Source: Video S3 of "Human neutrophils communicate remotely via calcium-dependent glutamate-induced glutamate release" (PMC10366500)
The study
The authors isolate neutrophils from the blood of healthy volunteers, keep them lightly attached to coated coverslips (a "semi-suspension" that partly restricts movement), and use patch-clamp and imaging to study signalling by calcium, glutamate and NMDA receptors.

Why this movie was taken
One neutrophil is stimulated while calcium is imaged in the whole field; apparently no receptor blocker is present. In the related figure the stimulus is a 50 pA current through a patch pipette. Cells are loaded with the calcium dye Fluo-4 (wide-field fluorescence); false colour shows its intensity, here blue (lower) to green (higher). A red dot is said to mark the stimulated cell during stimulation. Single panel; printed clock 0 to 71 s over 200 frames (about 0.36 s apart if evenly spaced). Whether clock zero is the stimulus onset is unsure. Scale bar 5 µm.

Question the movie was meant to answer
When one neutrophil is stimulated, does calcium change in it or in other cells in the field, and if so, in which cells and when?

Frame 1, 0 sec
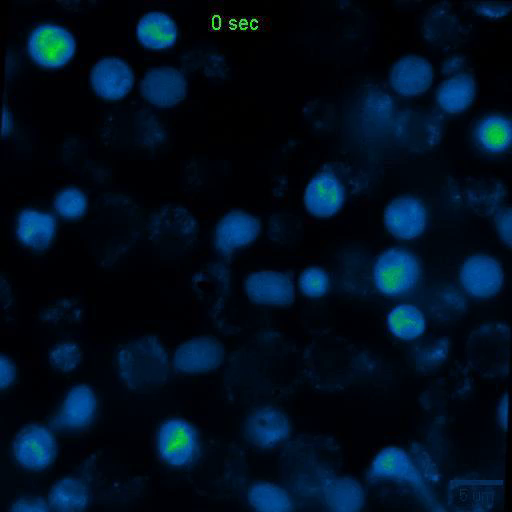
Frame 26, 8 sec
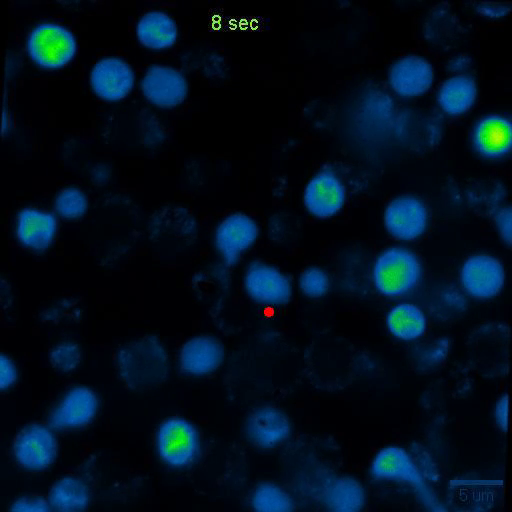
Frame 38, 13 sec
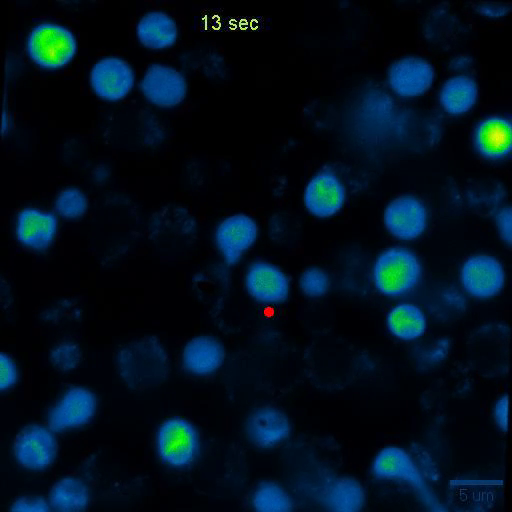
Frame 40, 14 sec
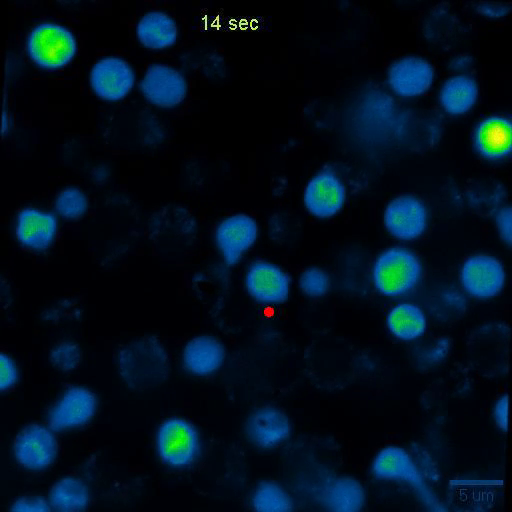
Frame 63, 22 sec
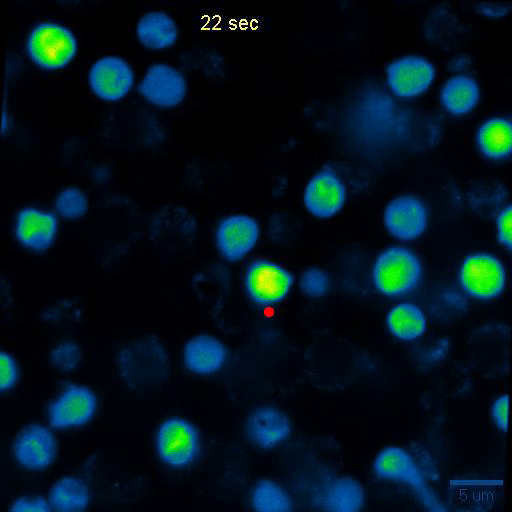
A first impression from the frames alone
Internal dye pattern at time zero appears to predict which neutrophils respond and reshape. Seen: the cells that later rise steeply and lie well inside the field begin with nearly even Fluo-4 signal. Cells with a fixed bright band, patch or dark inclusion mostly keep that pattern for 71 s, show no abrupt rise and hardly change outline. The smoothly filled cells also do most of the reshaping, including the oval and lower-left cells, whose calcium changes are weaker. The notes describe responders by position only. Inference: the field may hold two states, for example reactive cells with cytosolic dye and cells that are unresponsive, pre-activated or ageing, or whose dye sits in the nucleus or organelles and reports cytosolic calcium poorly. This would explain why distance does not predict response. The sorting is by eye and edge cells are hard to classify, so it could be selective.

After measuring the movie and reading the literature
Evenly dyed neutrophils responded; patterned ones rarely did
In one field of human neutrophils, all 4 fully visible cells with an abrupt calcium rise were among the 10 that looked evenly dyed at the start and none were among the 12 patterned ones, but most evenly dyed cells did not respond abruptly, starting pattern did not predict shape change, and two drug-treated movies did not repeat it.

The deciding tests cannot be run here: ionomycin, viability or nuclear stains, and a second undrugged field. Three tests I could run came out against the finding. Baseline texture did not predict shape change (rho -0.14, p=0.55). Neither blocker movie showed the association. And without the four steep cells, nothing remained among the other 18.

What is seen is narrow. I scored texture by program from frames 1-5, then measured later calcium. Of 22 interior cells, four rose by more than one baseline within about 4 s: the stimulated cell and three others. All were smooth: 4 of 10 smooth against 0 of 12 patterned (p=0.029), but p is 0.09-0.10 at looser cuts and 0.063 without the stimulated cell. Including edge cells, 7 of 29 are steep: 6 of 12 smooth against 1 of 17 patterned (p=0.011); these cells are cut by the frame. Even dye is therefore not sufficient: six of ten interior smooth cells had no abrupt rise, and two small round ones none at all.

Baseline brightness predicts slope about as well, and adjusting for it removes the texture-slope link in all 22 cells (p=0.30). The link returns only after a size cut I chose afterwards. Texture with gain-corrected peak does survive adjustment (p=0.013).

The display also misleads. The burnt-in scale bar brightens about fourfold while noise rises, so I infer bleach correction after annotation; the Methods mention such correction. Slow rises, in patterned cells too, are partly amplification. The four steep events survive its removal, and focus does not explain smoothness.

My preferred explanation, untested, is ordinary: a preparation mixing responsive neutrophils with quiescent, damaged, ageing or different cells. The authors report nonresponders and judged health by motility and evoked calcium. Chance, and a readout limit from trapped dye or high resting calcium, remain live; bright and dim regions rise alike in several patterned cells but not all. The paper's PMA check was made on separate cells.

The source figures do not sort cells by appearance. Fig. S2A traces five cells, all smooth by my scoring, so no patterned cell is shown. Calcium driving neutrophil spreading is known, as is partial response of a population. What is left as new is one small, single-field association. Blind scoring across the authors' other undrugged coverslips, ending with ionomycin, would settle it.

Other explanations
1) Chance in one field (about 25%). FOR: four interior events, one deliberately stimulated; p 0.017-0.10 by cut; p=0.063 without the stimulated cell at cut 0.06; no repeat. AGAINST: outcome-blind scoring, green-only texture (rho -0.55, p=0.008) and all 29 cells (p=0.006-0.026) agree.
2) Readout limit (about 20%): dye trapped in nucleus or organelles, or high resting calcium. FOR: F0 predicts slope as well as CV and removes the slope association when adjusted in all 22 cells. AGAINST: bright and dim parts of several patterned cells rise by similar factors (others differ, e.g. top-left 1.71 v 2.66); absolute rise still associates (rho -0.43, p=0.046), though not after F0 adjustment (p=0.23). The paper's PMA capacity check was in separate two-photon tests (Fig. 1D-F), not on these cells. Needs ionomycin.
3) Focus/height (about 7%). AGAINST: edge sharpness does not track CV (rho 0.20, p=0.37) or slope (-0.28, p=0.21); no z-stack exists.
4) Display gain as cause of steep rises (about 3%). AGAINST: they survive its removal; it does inflate slow drifts.

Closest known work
Nearest opened: PMC10366500 (source). Same movie; reports nonresponders and health criteria by motility and response. Left as new: only the possible link between baseline dye evenness and a steep rise, 4/10 v 0/12 interior cells in one field.
PMC6471475 (opened by keyword): review; a calcium rise precedes and causes neutrophil spreading. Covers calcium-shape coupling; no dye pattern in the passages read.
PMC5291781 (opened by keyword): Fluo-4 human neutrophils on P-selectin; reports the percentage of cells with calcium events. Different stimulus; no texture predictor in the passages read.
PMC2669154 (abstract only): human neutrophils ageing in vitro change receptor expression and signalling; indirect support.
PMC7372224 (abstract only): swarming and calcium alarm signals; context.

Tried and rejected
Focus as the cause of smoothness: no correlation. Colour-map kink as the cause of texture: green-only texture agrees. Repeated frames: none found. Gain as the cause of steep rises: rejected, though it undermines slow rises. Texture predicting reshaping: not supported. Graded association beyond the four steep cells: not found. Distance from the stimulated cell predicting slope: no (rho 0.13, p=0.58). Replication in S4/S5: none. Seven literature searches found no baseline-dye-pattern predictor; searches cover titles and abstracts only.

